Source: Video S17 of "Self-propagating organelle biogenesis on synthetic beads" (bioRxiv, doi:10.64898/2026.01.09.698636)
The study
The authors inject synthetic 1 µm beads, coated with nanobodies that capture a chosen tagged protein, into living early Drosophila embryos. They film how the beads behave in the shared cytoplasm, where the embryo's own centrosomes go through rapid cycles.

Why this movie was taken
It compares beads carrying two forms of the centriole protein Asl. Anti-ALFA-nanobody beads were co-injected with mRNA for Asl-WT-ALFA (left) or Asl-ΔPlk4-ALFA (right), which lacks the predicted Plk4-binding region. The ALFA tag is not fluorescent. Embryos express Plk4-NG (green, the kinase Plk4) and Asl-mCh (magenta, Asl). Beads can also be weakly autofluorescent in red. The embryo's own centrioles are present too. Asl beads tend to clump. Clocks are min:s from the first image, about 30-60 min after injection; the last frame reads 26:30 left and 22:30 right. About 30 s per frame is inferred from the left clock. Scale bars 2 µm.

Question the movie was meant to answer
Where is Plk4 found on and around each kind of bead, how does this change over time, and what, if anything, happens at the bead surface?

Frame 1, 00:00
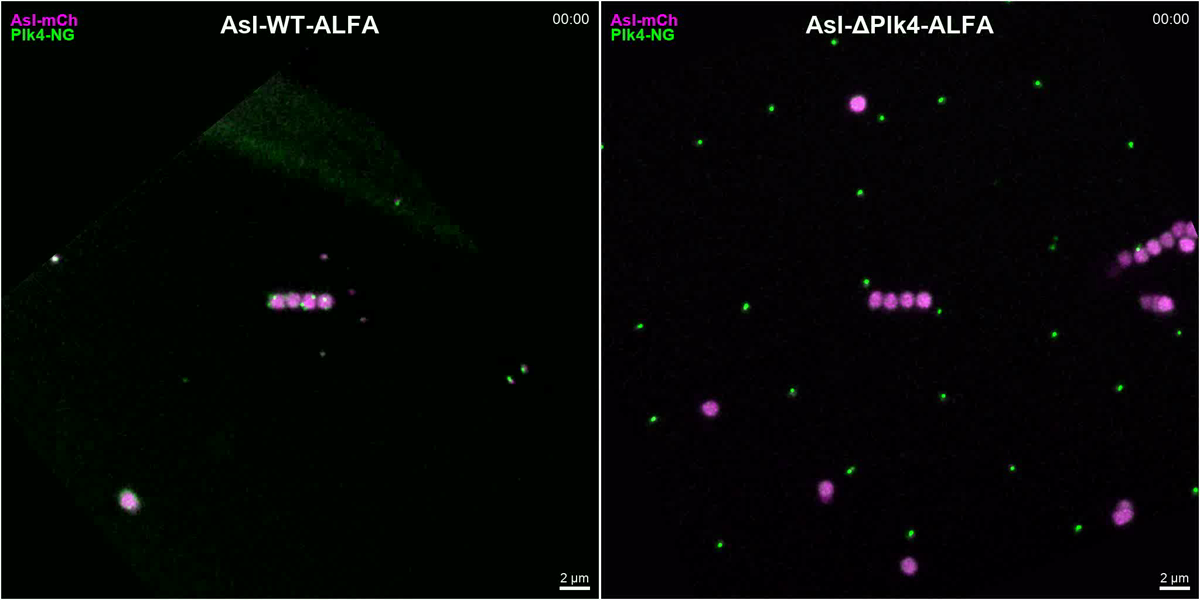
In the early Drosophila embryo, nuclei and centrosomes share one cytoplasm and cycle rapidly, with each centriole pair duplicating once per cycle. From other work, Asl surrounding the mother centriole binds and helps activate Plk4, which becomes confined to one site and, through Ana2 and Sas-6, starts a single daughter there; centriolar Plk4 also rises and falls with each cycle. The beads ask how much of this an Asl-coated surface can do without a centriole beneath it, and whether that depends on Asl's Plk4-binding region.

At the start, the wild-type Asl beads already hold Plk4, unevenly: Plk4-NG forms discrete foci along the rims and junctions of the four-bead chain, and also edges the lower bead. Small Asl-mCh dots, some Plk4-positive, lie near the chain; they could be the embryo's centrioles or bead-derived material. The ΔPlk4 beads almost entirely lack Plk4, although bright Plk4 dots, probably endogenous centrioles, are scattered around them, so this embryo does have Plk4 that can be recruited. The one focus on the oblique chain could be a centriole touching or overlying it. Red signal on the beads may be recruited Asl-mCh or autofluorescence, so it does not measure the invisible ALFA-tagged Asl.

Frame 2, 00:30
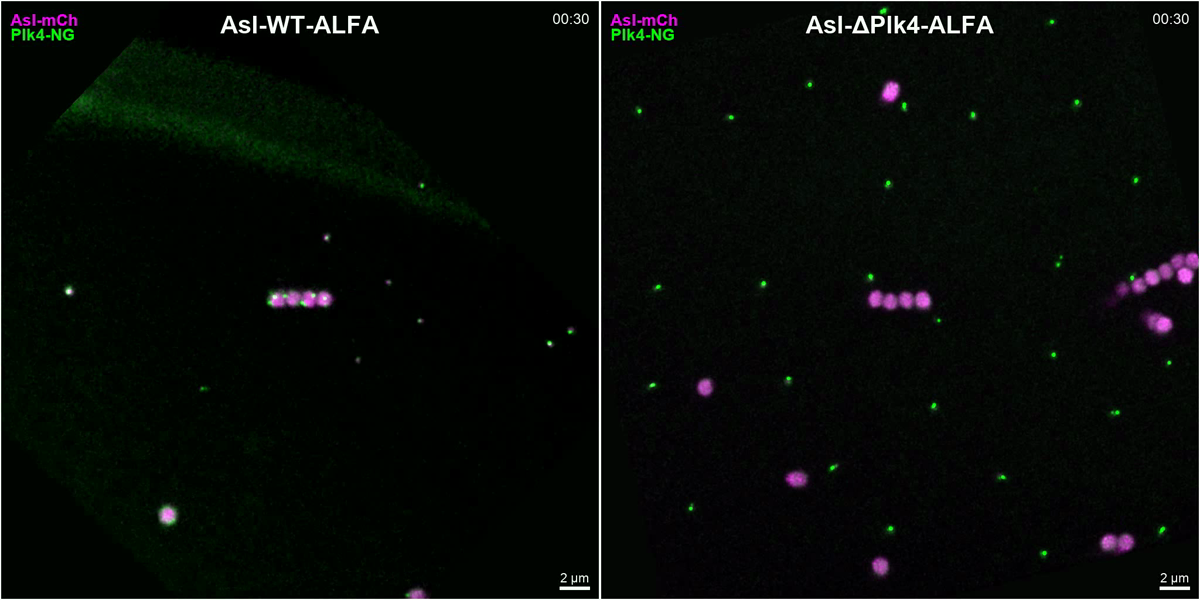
The wild-type Asl beads keep their Plk4 in place while the surrounding cytoplasm shifts. The foci on the four-bead chain stay at much the same rims and junctions, so these are probably sites of stable retention rather than passing particles. The small Asl- and Plk4-positive dots nearby move relative to the chain and to each other, so they are not fixed to it. Because the view appears to follow the chain, some of this apparent movement is drift of the chain itself through the embryo.

The ΔPlk4 beads still show no Plk4 rim, while the dots around them remain bright, so the contrast is not due to a lack of Plk4. The single focus on the oblique chain now sits just outside the bead edge, which strengthens the idea that it is a neighbouring centriole. A few dots now resolve as close doublets, perhaps centriole pairs that are separating or have turned in the focal plane; 30 seconds cannot tell which.

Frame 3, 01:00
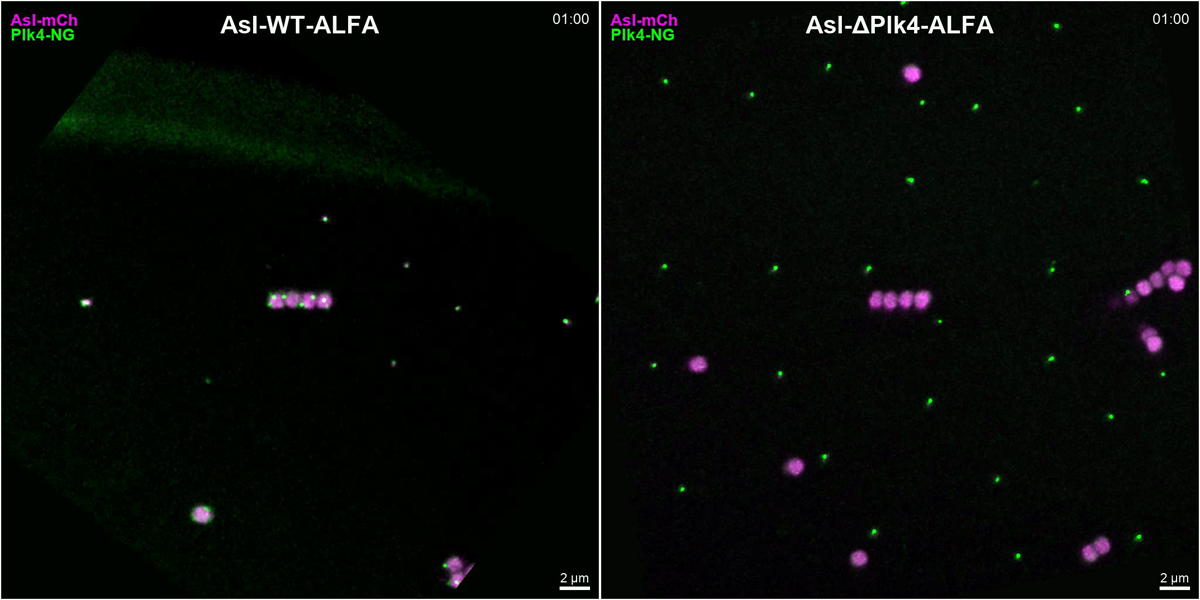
The wild-type Asl beads go on holding Plk4 in the same patches, and this now extends beyond one cluster: a bead group that has drifted into view also carries discrete Plk4 foci on its rims, and the lone bead has a patchy Plk4 edge. Uneven retention is therefore repeated across several wild-type beads. That would fit local clustering of Plk4 on the Asl coat, but uneven Asl coating could produce it too, and the foci alone do not show that the kinase is active.

The ΔPlk4 beads remain bare, single or clustered. The focus on the oblique chain stays beside the same bead as they drift, so it may be a centriole lodged there rather than one simply passing; nearby dots drift similarly, so attachment is unproven. The doublet between the two chains keeps about the same spacing, which gives no sign of separation, while several other dots now look elongated, perhaps from turning or focus.

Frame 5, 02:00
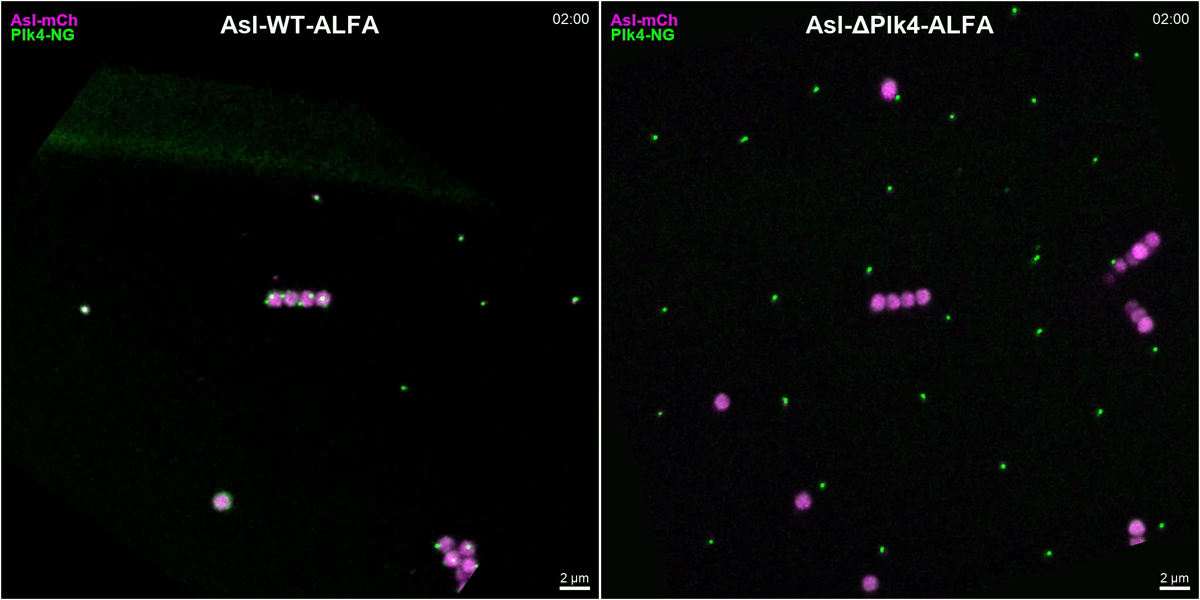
The wild-type Asl surface keeps its Plk4 in discrete patches. The foci on the four-bead chain hold much the same positions. As more of the lower cluster drifts into view, several of its beads also carry foci, and the lone bead's Plk4 edge now extends around much of its rim. Because that bead has also moved, turning or refocusing could account for this without new recruitment. At 02:00 a small Asl dot with little Plk4 appears about 1 µm from the surface of one end bead. It could have come off the bead or be a centriole arriving from another depth; no contact was seen.

The ΔPlk4 beads stay bare even when Plk4-positive particles come close. A dot, probably a centriole, has approached the uppermost single bead and now touches or overlies its edge, yet no Plk4 appears around the rest of the rim. The dot by the oblique chain separated clearly from the beads and then lay close again as the chain tilted, which weakens my suggestion that it was lodged there. The nearby doublet's faint partner looks slightly farther away, but turning could explain so small a change.

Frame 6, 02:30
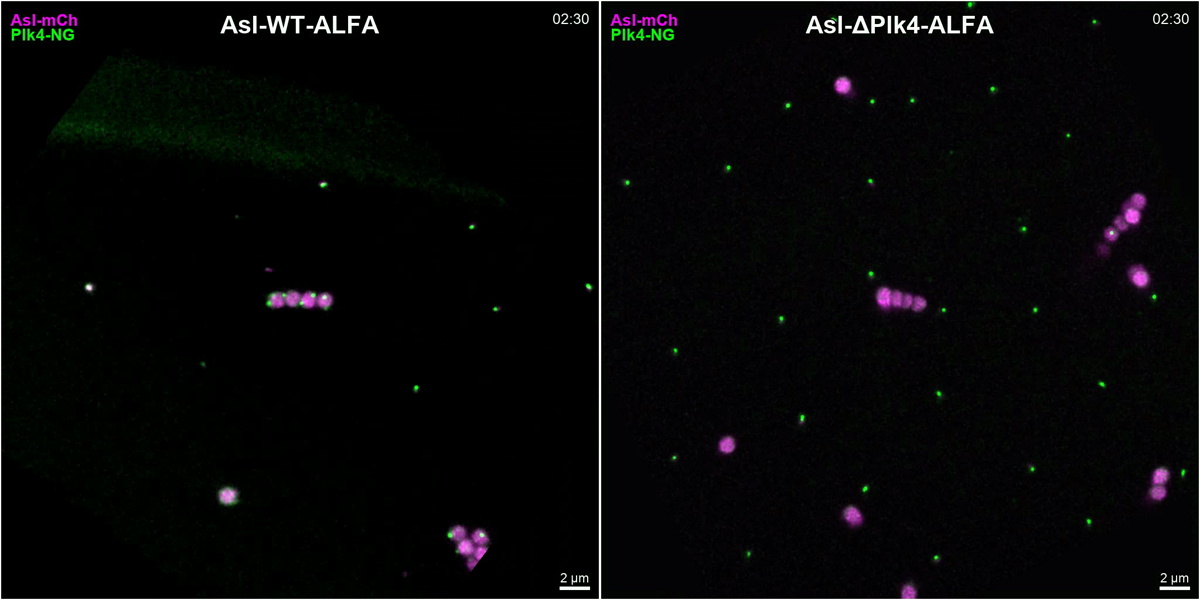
The ΔPlk4 surface still fails to hold Plk4, even after contact with a Plk4-bearing particle. The dot that touched or overlay the uppermost single bead now lies clear of it, leaving no visible Plk4 on the rim, so they probably only passed or brushed each other. The dot by the oblique chain now overlies one of its beads as a single compact spot. It has changed position relative to the chain too often to look like a fixed surface patch, and is more likely a nearby centriole. The four-bead chain and a shorter chain have both tilted, and their newly presented faces are bare too.

The wild-type Asl beads keep Plk4 foci on the chain and lower cluster. The lone bead's rim looks fainter and less complete, which favours turning or focus over steady recruitment. The ΔPlk4 doublet now appears mainly as one dot with a faint neighbour, so its earlier widening was probably not real separation.

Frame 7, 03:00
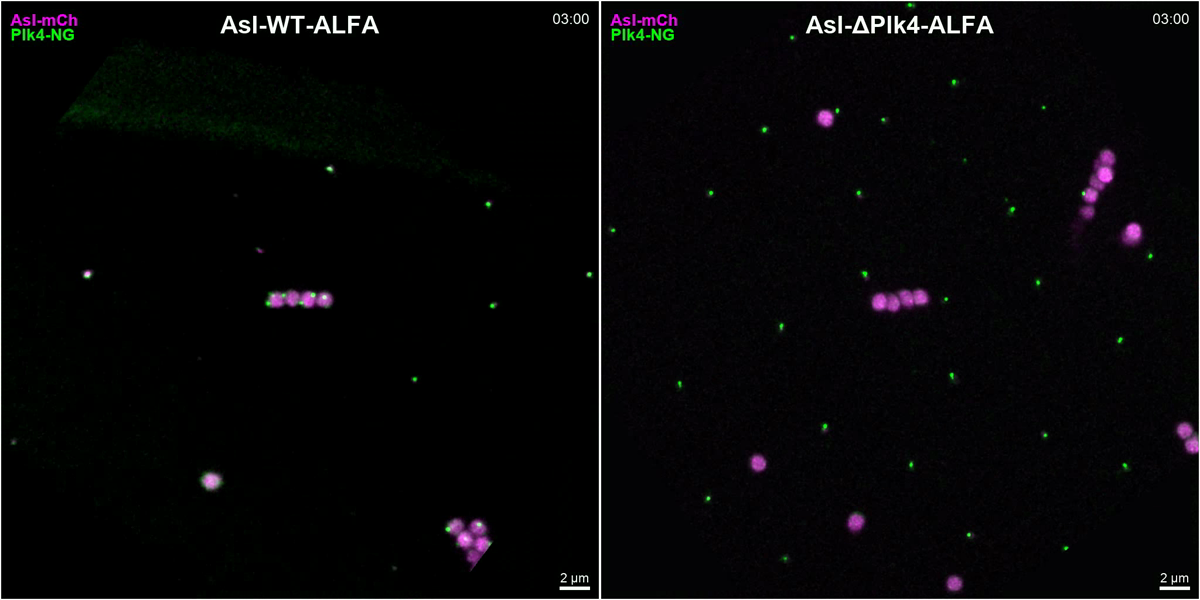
The wild-type Asl surface keeps Plk4 in discrete patches, with no clear gain or loss over these 30 seconds. The four-bead chain retains the same pattern of rim and junction foci, the lower cluster still carries its focus on an outer bead, and the lone bead again shows a Plk4 edge around much of its rim, so its varying completeness is probably turning or focus.

The ΔPlk4 chain has swung so that all four beads lie nearly in one plane, and none has a Plk4 rim, making a hidden patch less likely. On the oblique chain, the Plk4 dot has gone from overlying one bead to sitting at that same bead's edge as the chain turned. My last note dismissed attachment too firmly: a centriole loosely stuck to this bead could also do this. Another dot now lies against the uppermost bead, again without Plk4 spreading onto it. Faint Asl-mCh beside several free dots supports their being centrioles.

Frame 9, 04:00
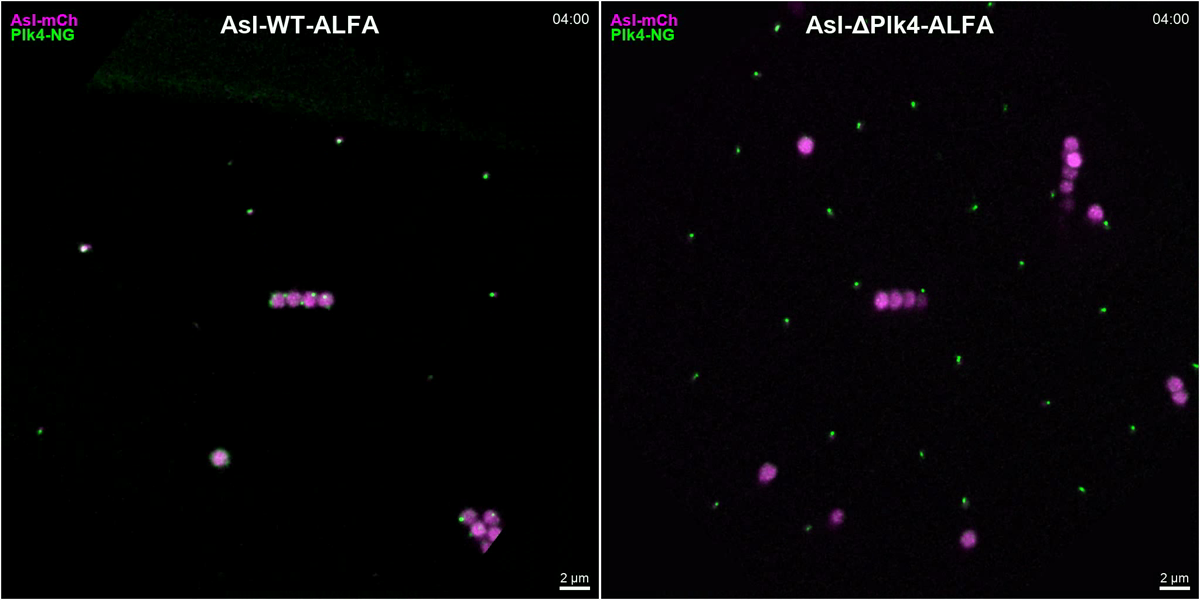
Plk4 at the ΔPlk4 embryo's centrioles is falling, while the beads there still take up none. By 04:00 the median Plk4 signal of the dots has dropped by about a third since the start, although their faint Asl-mCh has not. Some bleaching may contribute. The dot beside the oblique chain left the bead edge by 03:30 and is still separate at 04:00, farther down the chain, so the loose sticking I allowed for last time is unlikely to have lasted. The dot near the uppermost bead has also moved away, leaving a bare rim. Two other dots, probably centrioles, have come up against beads, and neither bead shows Plk4 spreading around it. Such brief encounters probably reflect cytoplasmic movement.

The wild-type Asl beads keep their foci on the chain and lower cluster, only slightly dimmer, and the lone bead keeps a patchy edge. The Asl dot that appeared beside the chain at 02:00 has moved steadily outward, from about 3 µm to 6 µm from the end bead, and has gained Plk4 while its Asl changed little. It therefore behaves like a centriole or a centriole-like particle loading Plk4, but whether it came from the bead remains uncertain.

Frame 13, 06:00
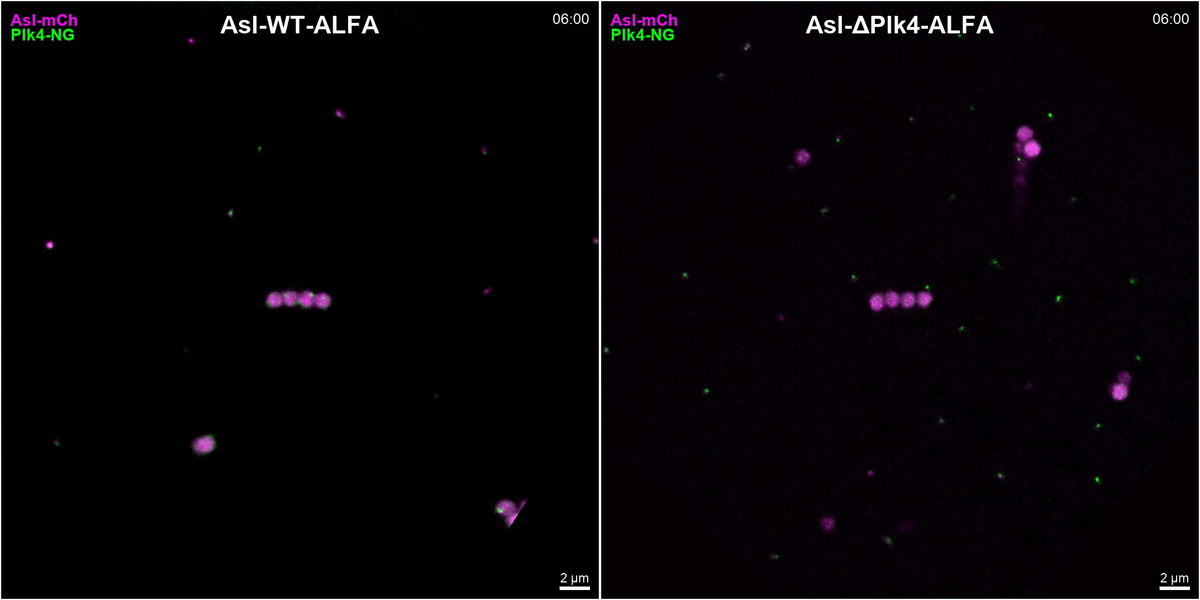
Plk4 is now declining at both centrioles and wild-type Asl beads, the first clear loss in the wild-type embryo. Several free dots that carried both proteins become mainly Asl-mCh dots from about 04:30-05:00. Because Asl remains visible, this is selective Plk4 loss rather than defocus, and it supports these dots being centrioles. The four-bead chain keeps clear Plk4 foci until about 05:30, then dims sharply by 06:00 to weak edges and a small remnant focus; the lower cluster keeps a focus. The beads therefore seem to lag the centrioles by about a minute.

The ΔPlk4 beads have no Plk4 to lose, but the dots around them have continued the gradual decline that began in the first minutes. By 06:00 their median Plk4 is below a third of its starting level while Asl is nearly unchanged, so this embryo is ahead of the wild-type one. In other work, centriolar Plk4 starts to rise in mitosis, peaks in early to mid S-phase and is lowest by the next mitosis [PMC7327525], so the wild-type Asl surface is probably responding to the same cycle. Bleaching or a general drop in NG detection remains possible; recovery would argue against bleaching.

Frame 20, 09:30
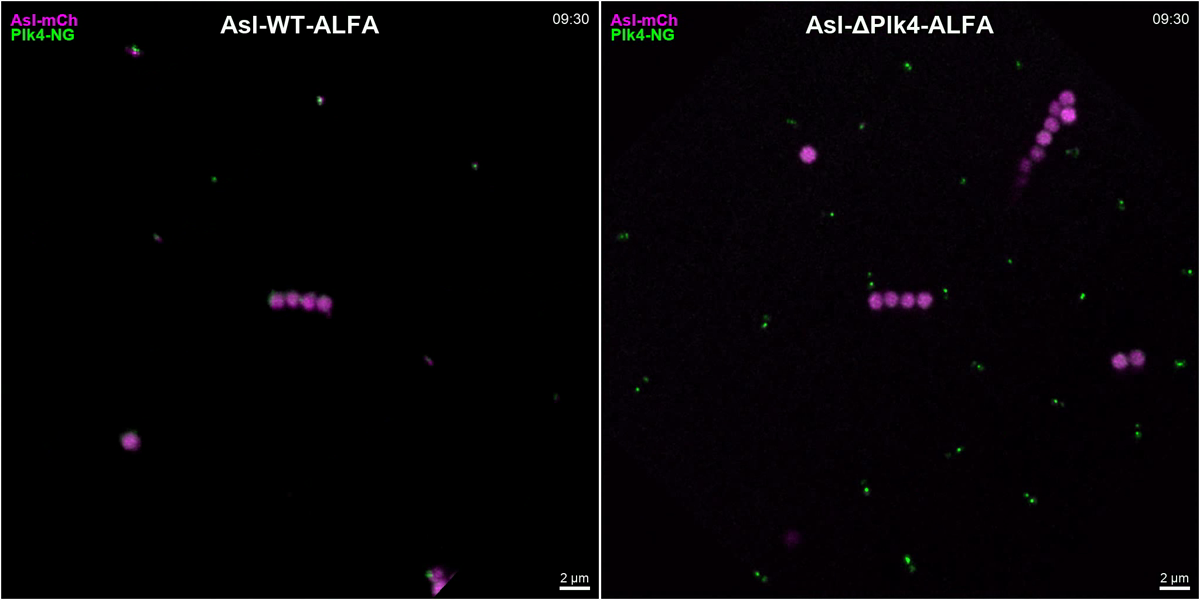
Plk4 is returning to the centrioles, which argues against bleaching as the main cause of the earlier loss and supports a reversible cycle. In the wild-type embryo, several free Asl dots stay low in Plk4 until about 08:00, then regain it by 09:30. The four-bead chain does not follow yet: it keeps only weak Plk4 edges, and the lone bead remains mostly without Plk4. At 09:30 a small Asl-positive protrusion, without visible Plk4, stands out from one end bead. It could be material coming off the bead or a centriole touching it.

Around the ΔPlk4 beads, centriolar Plk4 is lowest relative to Asl at about 06:30 and is already recovering by 07:30. The dots then nearly vanish at 08:00-08:30 in both channels as the oblique chain shifts out of view, so that gap is a change of focal plane rather than Plk4 loss. They reappear at 09:00, many as close doublets. These are probably centriole pairs that have disengaged and are separating, as known around mitotic exit, with each member recruiting Plk4 for the next cycle. The ΔPlk4 beads stay bare through this reloading, despite bright centrioles close to the chain; their pale lower edges at 08:30 coincide with motion smearing and do not last.

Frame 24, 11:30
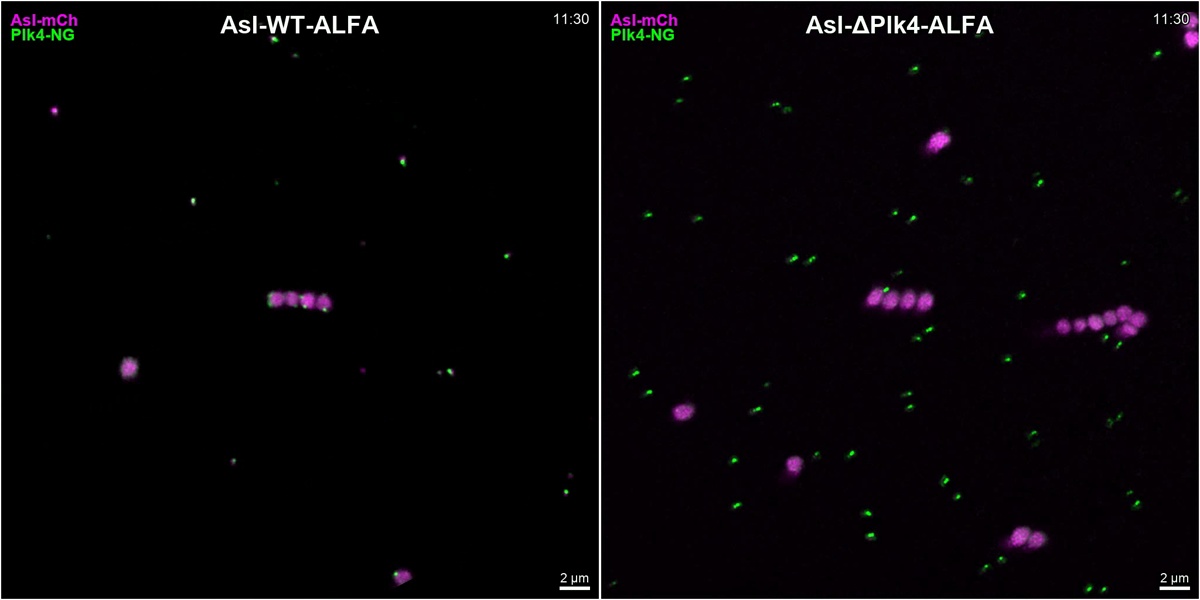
The wild-type Asl beads appear to release small Asl-positive particles as Plk4 reloads. The protrusion on the end bead is a separate dot beside that bead by 10:00 and lies about 5 µm from its centre by 11:30, still almost without Plk4. A second, fainter Asl dot appears above the chain at 10:00 and moves off in another direction, so shared drift does not explain both; it shows a trace of Plk4 by 11:30. Particles budding from the coated surface would explain this, though a centriole that stuck to the end bead and left could look similar. Discrete Plk4 foci return to the rims and junctions of the four-bead chain from about 10:30 and are clear by 11:30. Loss followed by recovery on the same chain supports cyclic recruitment over bleaching. The lone bead has only a weak, patchy edge. One elongated Asl dot nearby resolves into two, probably a disengaging centriole pair, with Plk4 first on one member.

Around the ΔPlk4 beads, doublets widen from roughly half to about one bead diameter with Plk4 on both members, strengthening the view that disengaged centrioles are moving apart. The ΔPlk4 beads miss the reloading and release no visible Asl dot. The spot overlying the four-bead chain belongs to a pair already beside it, so it is probably a centriole.

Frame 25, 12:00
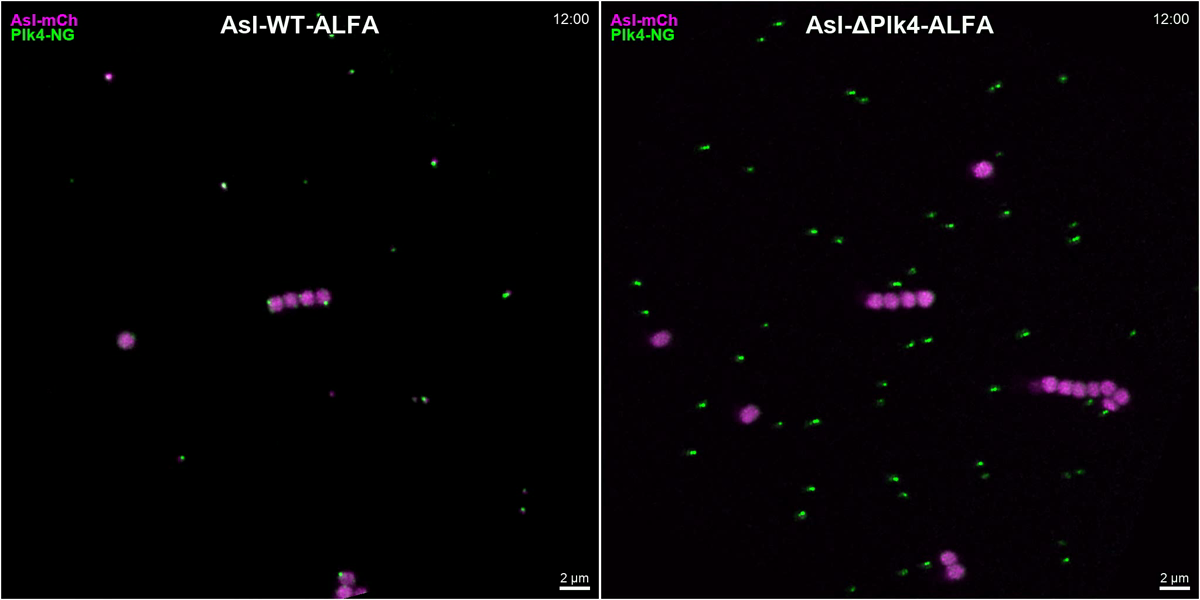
Centriole pairs in the ΔPlk4 embryo continue to separate, while the beads there still recruit no visible Plk4. Most trackable pairs around the two chains are slightly wider than 30 seconds ago, and several now sit about one bead diameter or a little more apart, with Plk4 on both members. Each increase is small, but its repetition across pairs favours continued separation. Many dots are stretched in the same direction, which is probably motion during the scan rather than new splitting. The spot that overlay the four-bead chain now lies clear of it beside its partner, leaving bare beads, so it was a centriole, as suspected.

The wild-type Asl chain keeps its reloaded Plk4 as foci, clearest at one end and under the opposite end bead, and they stay with the beads as the chain tilts. Of the two Asl dots that moved away from the chain, the upper one now carries clear Plk4 while the lower one remains mainly Asl. The lower cluster also carries a focus, but the lone bead shows little Plk4, so reloading remains uneven between beads.

